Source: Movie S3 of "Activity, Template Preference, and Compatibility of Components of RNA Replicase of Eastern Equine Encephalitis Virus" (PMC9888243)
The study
The authors build plasmid systems in which alphavirus replicase proteins and a reporter-carrying template RNA are supplied separately in human cells, and test which replicases can use which templates and whether template-bearing cells could serve as biosensors for virus infection.

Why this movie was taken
It belongs to the biosensor tests with the chikungunya virus (CHIKV) template. HEK293T cells were co-transfected with HSPolI-FZsG-CHIKV (template RNA with the green reporter ZsGreen under the viral subgenomic promoter) and CMV-P1234-CHIKV (the matching replicase polyprotein); no virus is added. ZsGreen reports synthesis of viral RNA from the template. Left panel: ZsGreen fluorescence (green), with a printed clock; right panel: the matching transmitted-light view in grey, used to look for cytopathic effect. EVOS M7000 microscope, one image every 30 min for 24 h (clock 0 to 24 h; what event 0 h marks is not stated for co-transfected cells). Scale bars 200 µm.

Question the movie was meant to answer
Does ZsGreen signal change in these cells over the recording, when and in which cells, and does the appearance of the cell layer change?

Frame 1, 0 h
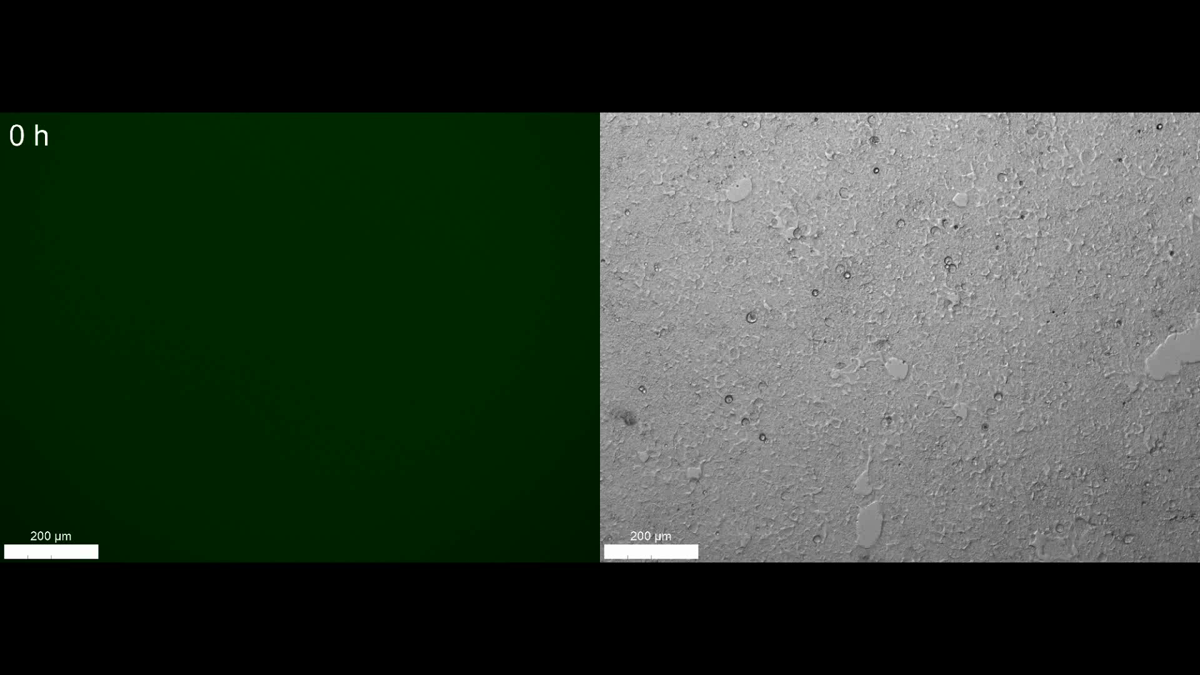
These HEK293T cells carry a split alphavirus replication system. From one plasmid, the cell's RNA polymerase I should transcribe the CHIKV template RNA in the nucleus; from the other, a CMV promoter drives mRNA for the P1234 polyprotein. In alphaviruses generally, the nsP2 protease first frees nsP4, and membrane-bound P123 plus nsP4 copies the template into a minus strand; further cleavage of P123 then favours new genomes and capped subgenomic RNA (PMC8475546). Here the subgenomic RNA encodes ZsGreen, so a cell should light up only after taking up both plasmids and completing the whole chain. No virus is added, so each positive cell should reflect its own transfection, not spreading infection. The movie asks when cells switch on, how many do, and whether replication harms them; in other work, nsP2 of CHIKV and its relatives suppresses host transcription and adds to cytotoxicity (PMC4786200).

At 0 h no cell shows ZsGreen above the diffuse background, so subgenomic expression is absent or below detection. Plasmid expression and early replicase assembly may already be under way, unseen. The cells form a nearly confluent sheet with a few bare gaps and scattered round bodies, probably mitotic, loosely attached or dead cells, with no widespread cytopathic effect.

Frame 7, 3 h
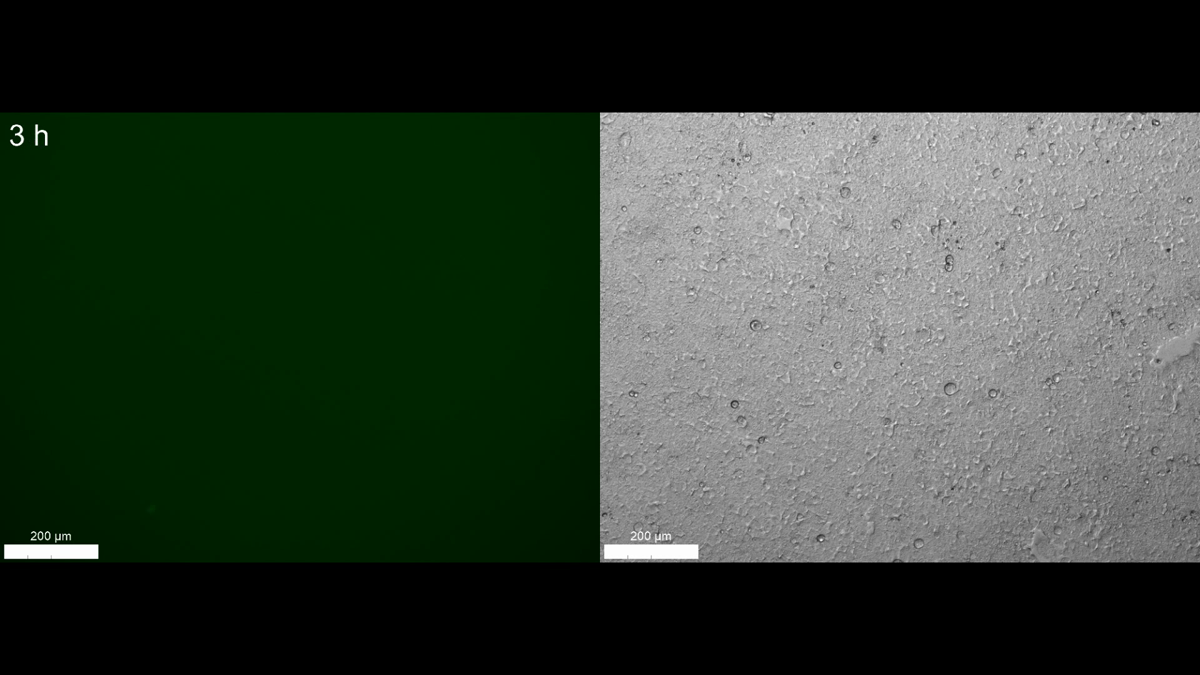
The HEK293T cells are closing the remaining holes in their sheet while the first of them begins to express the reporter. Small gaps fill within the first hour or two, a larger one shrinks steadily to a trace by 3 h, and the largest, at the edge of the field, falls to about 30% of its starting area but is still roughly 100 µm long. Cells bordering the gaps are probably spreading and crawling into the free space. Division can add little in 3 h, since this line usually doubles in about a day. Such movement needs working actin and adhesion, so the layer as a whole looks healthy, with no cytopathic effect.

Several round bodies hold nearly the same place and shape throughout. That is long for mitosis, usually about an hour, so these are more likely dead or poorly attached cells; their number does not clearly rise.

At 3 h one cell shows faint ZsGreen, just above background, where none was detectable at 2.5 h. Every other cell is still silent, so replicase production, template copying or ZsGreen maturation could each be limiting there.

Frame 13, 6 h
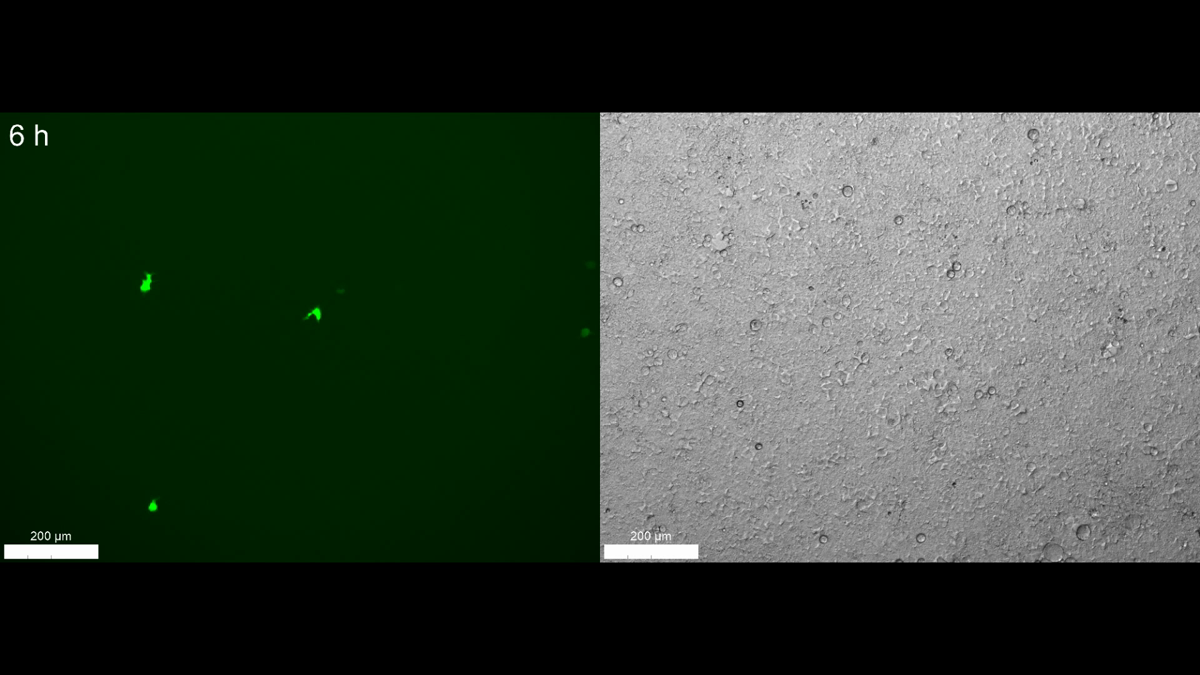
The CHIKV replicase is now working in a few cells, which switch on one at a time. The cell that was faint at 3 h brightens through 3.5 h and is strong by about 4–4.5 h. A second cell emerges at 4.5 h and a third is clear by 5 h, and both are bright by 5.5 h. By 6 h there are three strong cells and about three faint ones, two of them near the field's edge.

Each of the three strong cells goes from barely detectable to bright in about an hour to an hour and a half. That fits replicase amplifying its template and then making abundant subgenomic ZsGreen mRNA, though ZsGreen alone cannot separate these steps. The bright cells lie hundreds of micrometres apart, as expected for independent transfections; differing plasmid doses probably stagger their onset.

The first cell draws in its process and becomes compact, which could be ordinary motility or early stress. Meanwhile the sheet closes its last large gap by about 5.5 h, with no general cytopathic effect.

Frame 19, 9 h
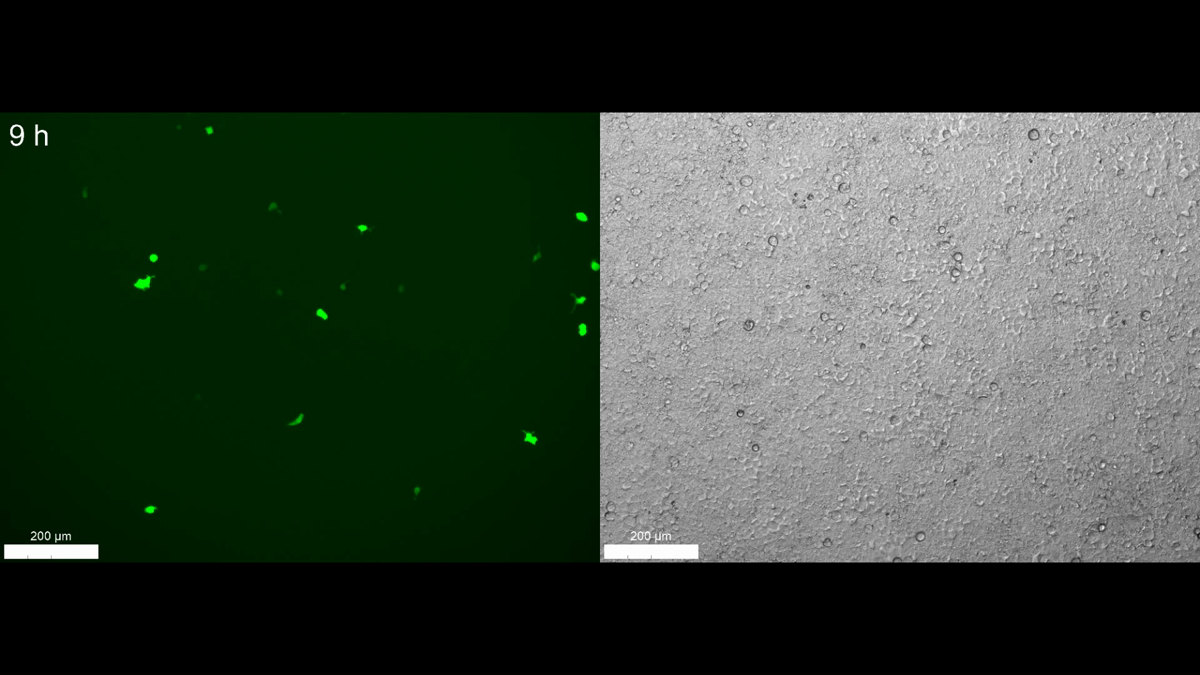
Replicase output now reaches many more HEK293T cells, and recruitment speeds up. Through 6.5 h the cells already lit mostly just brighten. New faint cells appear from about 7 h across the field, giving roughly a dozen clearly positive cells and several faint ones by 9 h. Many pass from faint to bright in about an hour, but one dim cell near the central bright one gains most of its signal by 6.5 h and then creeps up only slightly to 9 h. Perhaps it received little of one plasmid, so that replicase or template limits its subgenomic RNA.

Some positives are now neighbours, notably near one edge. With no virus added, local clustering of transfected cells or their daughters explains this better than spread.

One edge cell brightens by 6.5 h, rounds up by 7.5 h and becomes two-lobed by 8–8.5 h. This is probably mitosis, suggesting early replication has not yet blocked division there, although the lobes have not separated by 9 h. The last small gap seals and the sheet shows no cytopathic effect.

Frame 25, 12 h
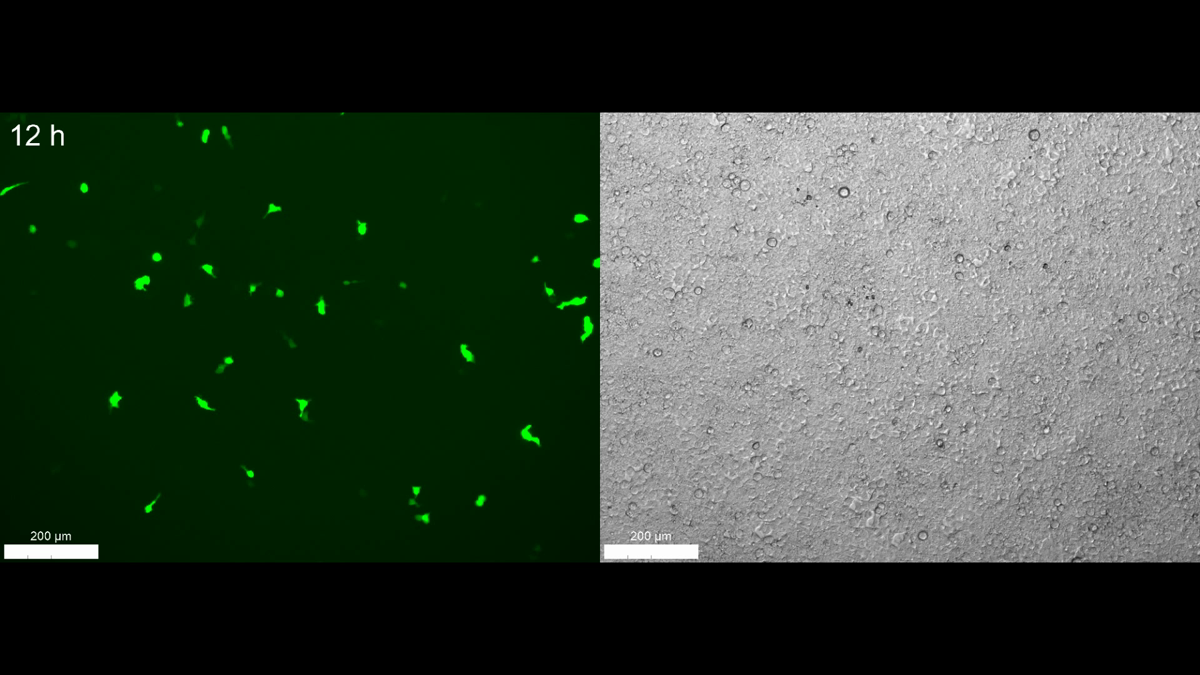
The HEK293T cells continue to switch on replicase-driven ZsGreen at a fast, staggered pace: clear positives more than double, from about a dozen to roughly thirty, with more faint ones still emerging. One isolated cell appears at 9.5 h and is bright by 11 h, so slower cells follow much the same course as early ones. This suggests that the delay lies mainly before detectable output, perhaps in building enough replicase and template. By contrast, at least one dim cell stays dim throughout, which fits limiting plasmid dose.

New positives arise both alone and beside lit cells, so the pattern still favours independent transfection.

The cells lit at 9 h keep their signal. One bends from a spiky form into a crescent and partly reopens, and an edge cell elongates, so their cytoskeletons still work. A late-emerging round cell becomes two-lobed at 12 h, possibly dividing. A few dark fragments gather mid-sheet, perhaps local cell death, but the layer remains confluent without general cytopathic effect.

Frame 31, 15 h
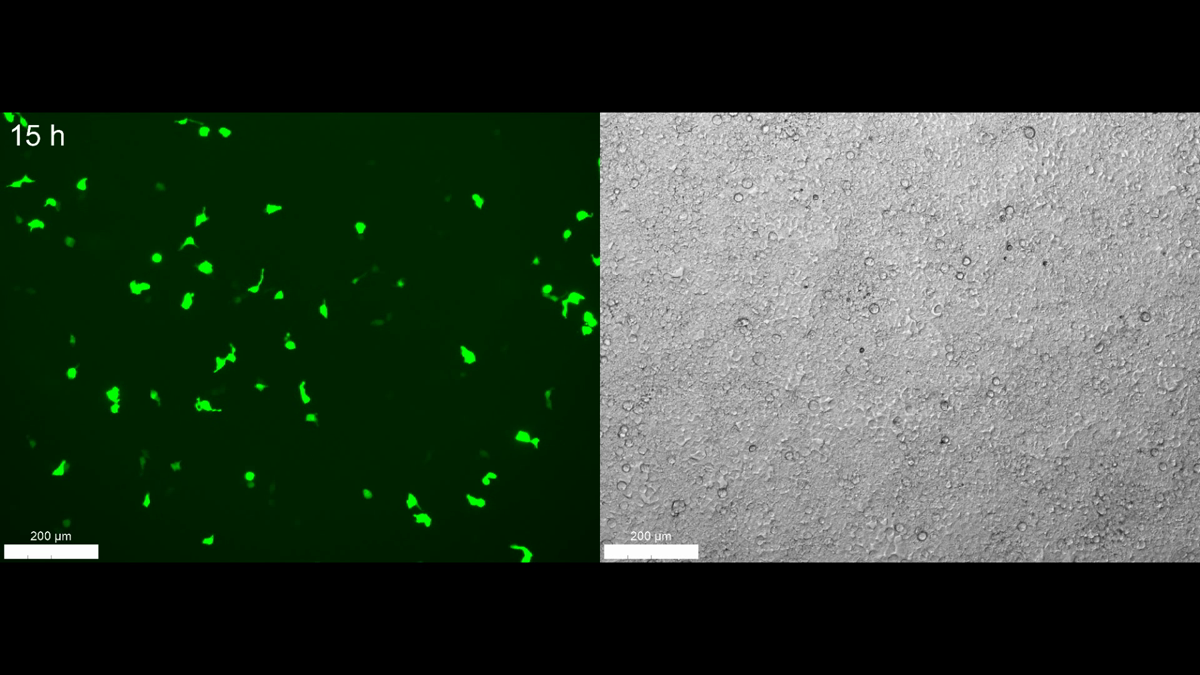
Replicase output is still starting up in new HEK293T cells, with clear ZsGreen positives rising from about thirty to roughly fifty, a smaller proportional gain than over the previous interval. An isolated cell is barely visible at 13.5 h and strong by 14–14.5 h, and another comes up from about 13 h, so late starters can still amplify quickly. Other cells climb only slightly over three hours. The 9.5 h cell's rapid rise is therefore not universal, and the slow cells probably have less replicase or template, or weaker expression.

Most bright cells keep reshaping and extending processes, including a neighbouring pair that is unequal at 12 h but equally bright by 13 h. The cell that was two-lobed at 12 h elongates by 13 h, as two daughters respreading would. One bright cell stays round throughout, too long for ordinary mitosis, perhaps because it is stressed or poorly attached. New positives remain scattered, including isolated ones, as expected for independent transfection.

The dark fragments mid-sheet become more numerous by 13.5 h and thin out by 15 h, but the cells around them now look finely granular and rounder, so some local damage or crowding remains possible. The sheet stays confluent, without general cytopathic effect.

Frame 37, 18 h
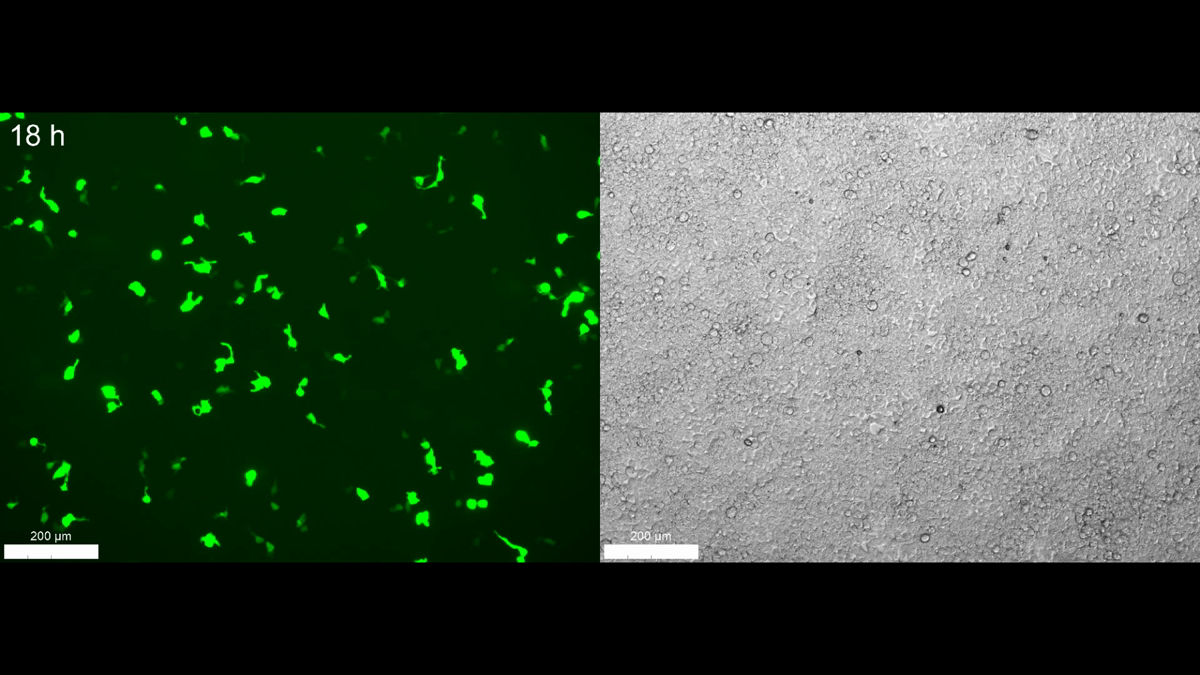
Replication keeps starting in fresh HEK293T cells, and clear ZsGreen positives rise from roughly fifty to about eighty to a hundred, depending on how touching cells are separated. The gain is larger than in the previous three hours, so new positives are accumulating faster, probably as more transfected cells finish their staggered delays, with some division of cells already lit.

Two nearby cells are barely detectable at 15 h and bright by 16.5 h. An isolated mid-field cell goes from dim at 16 h to bright by 16.5 h, so amplification is still fast this late. In a dim neighbouring pair, one cell climbs steadily over three hours while its partner gains little, again suggesting limited plasmid dose or weak expression.

Most bright cells still bend and extend processes. The cell that was two-lobed at 12 h and then spread becomes two round lobes by 15.5 h, which draw apart but stay rounded side by side to 18 h. These are probably its two daughters, rounding again through stress or loose attachment, although two unrelated neighbours remain possible. The persistently round cell remains round and bright.

Round bodies gather in small patches, one of them where the dark fragments lay mid-sheet, but the sheet stays confluent, without general cytopathic effect.

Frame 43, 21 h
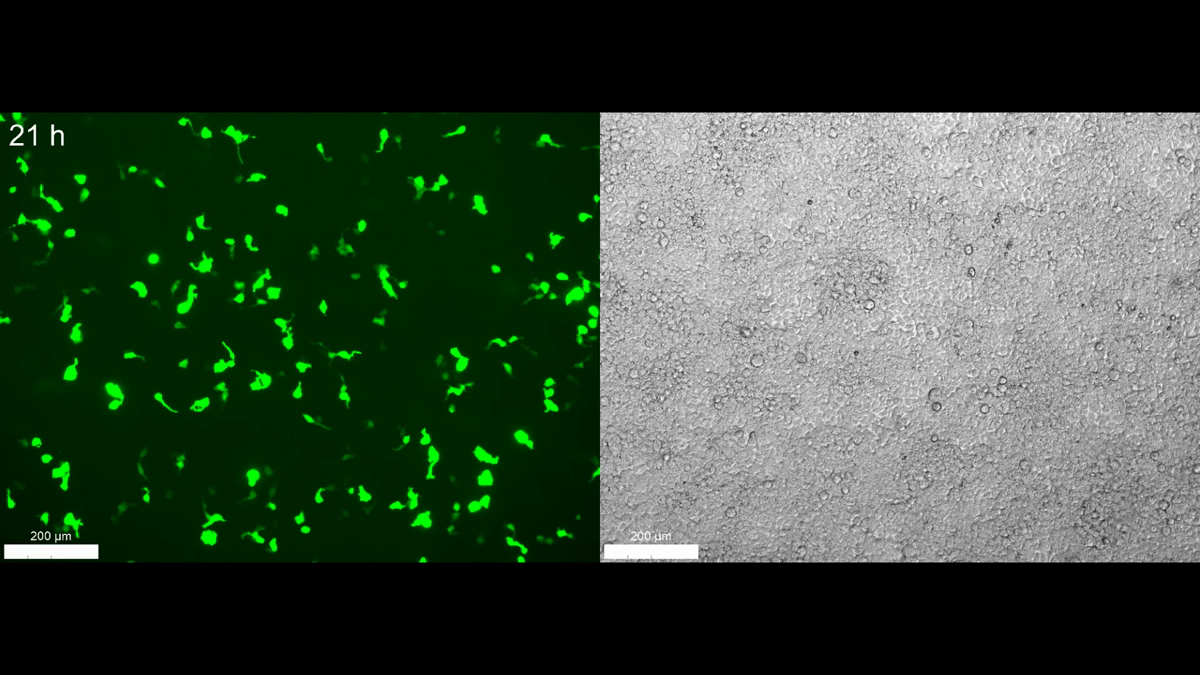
HEK293T cells are still starting replication 21 h into the recording, and at the fastest pace so far. Clear ZsGreen positives rise from about eighty to a hundred to roughly 125–155, so the supply of late starters is not yet exhausted. One mid-field cell is undetectable at 18 h, faint at 18.5–19 h and bright by 20–20.5 h; a neighbour goes from faint at 19 h to bright by 20 h. Both repeat the rapid rise seen in earlier cells, while cells in nearby dim pairs climb slowly or scarcely at all.

The first of these late cells has a long, thin process reaching toward other positives. In other work, nsP1 of the related Semliki Forest virus induces filopodia-like structures in HEK293 cells (PMC2430273), so the replicase may contribute, although ordinary HEK293T processes could look similar. Most bright cells persist and reshape. The pair of round lobes rejoins and becomes irregular from 19 h, so its rounding was not final, but the long-rounded cell still does not respread.

The mid-sheet patch of round cells becomes distinct from about 19 h and overlaps several positives. Local crowding, piling up or cell damage could explain it; other areas rich in positives show no such roughening. The layer remains confluent without general cytopathic effect.

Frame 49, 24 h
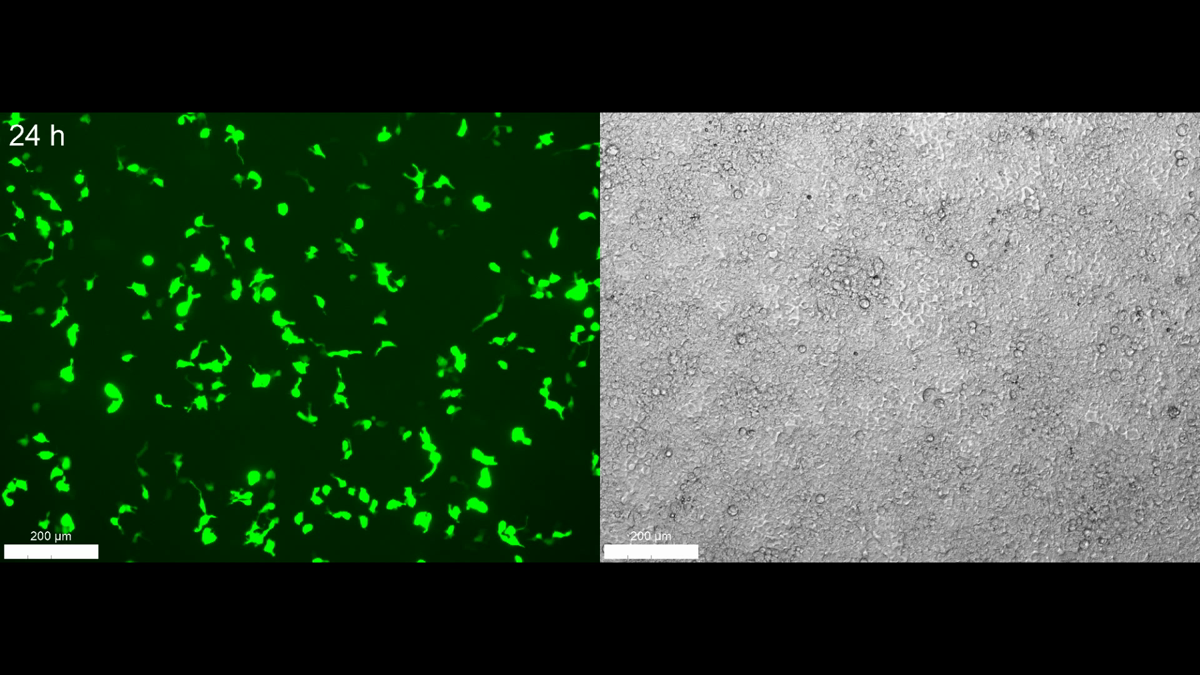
The CHIKV replicase is still starting up in new HEK293T cells when the recording ends, bringing clear ZsGreen positives to roughly 160–210 with no obvious plateau; crowding makes the count approximate. An isolated cell goes from barely detectable at 21 h to bright by 22.5 h, and a faint pair brightens over the same period. Several cells, faint at 21.5 h and bright by 23 h, join neighbours lit earlier to complete a loose ring. Without virus or supplied structural proteins, shared plasmid uptake or sister cells probably explain this local grouping better than spread. A dim cell beside a bright round one climbs only slowly.

Most bright cells persist, and some branch or extend processes, including the pair that had stayed rounded until 18.5 h. Strong replicase output has therefore not yet caused widespread loss. ZsGreen is generally stable, however, so lasting signal does not prove ongoing RNA synthesis. The mid-sheet patch of round cells persists without clearly spreading, and the long-rounded cell stays round. The sheet remains confluent; any harm within individual positive cells could go unnoticed in it.

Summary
In these HEK293T cells, one plasmid should supply CHIKV template RNA and the other the P1234 replicase polyprotein. By design, ZsGreen appears once replicase copies the template and makes subgenomic mRNA. No cell was detectably positive at 0 h. One faint cell emerged at 3 h and was strong by 4–4.5 h. Three strong cells were present at 6 h, about a dozen at 9 h, thirty at 12 h, fifty at 15 h, eighty to a hundred at 18 h and roughly 160–210 at 24 h, with no plateau. Gains grew larger up to 18–21 h. Many cells brightened within one to two hours of detection, whether early or late starters, while some climbed slowly or stayed dim. Positives arose both alone and beside others, as expected for independent transfection; sister cells and shared plasmid uptake may explain local groups. Most bright cells persisted and reshaped. The sheet closed its large gaps by about 5.5 h and stayed confluent, becoming more crowded and locally rounded later.

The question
Yes, ZsGreen changes: it is absent at 0 h, convincing in a few cells by 4.5–6 h, and present in scattered cells across the field by 12–24 h, although most of the sheet remains negative. The layer closes its gaps between 0 and 9 h, then gains rounded cells and a mid-sheet patch that grows from a site of dark fragments and is distinct from about 19 h, without general cytopathic effect. The companion movies show what such an effect looks like: in template-bearing cells given CHIKV or SINV (Movies S4, S5), the layer becomes coarse with rounded cells and bare gaps. The movie answers timing and location clearly, with approximate counts because positives crowd together. It answers cytopathic effect only partly, since a dense sheet can hide harm to individual positive cells. It includes no template-only or replicase-only control. Movie S5 helps: template-bearing cells given SINV stay essentially dark for 24 h, so template alone or with that virus gives little signal under those conditions, although transfection there is not shown independently.

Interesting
1. Cells differ greatly in delay, yet many rise quickly once visible, while some stay dim. Replication may need a threshold dose of replicase and template before amplifying. Moderately confident in the pattern, less in the cause; tagging each plasmid with a different marker and tracking single cells, with a polymerase-dead nsP4 control, would test it.

2. Some positives extend long, thin processes, notably at 21–24 h. CHIKV nsP1 might promote these, as nsP1 of Semliki Forest virus does in HEK293 cells (PMC2430273), but ordinary HEK293T processes could look alike, and negative cells' outlines are hidden. Low confidence; compare cells expressing membrane-marked ZsGreen alone, replicase, or replicase with palmitoylation-deficient nsP1, checking that replication is matched.

3. Two positives became two-lobed, at 8 h and 12 h, and may have divided. The lobes of the second spread, rounded up from 15.5 to 18.5 h and then reshaped again, whereas another bright cell stayed round from its first appearance to 24 h. Continued replicase activity might disturb adhesion or mitotic exit, or these cells may simply be stressed. Low confidence, from few cells; a histone marker and death dye, with nsP2 mutants, could distinguish arrest, death and detachment.

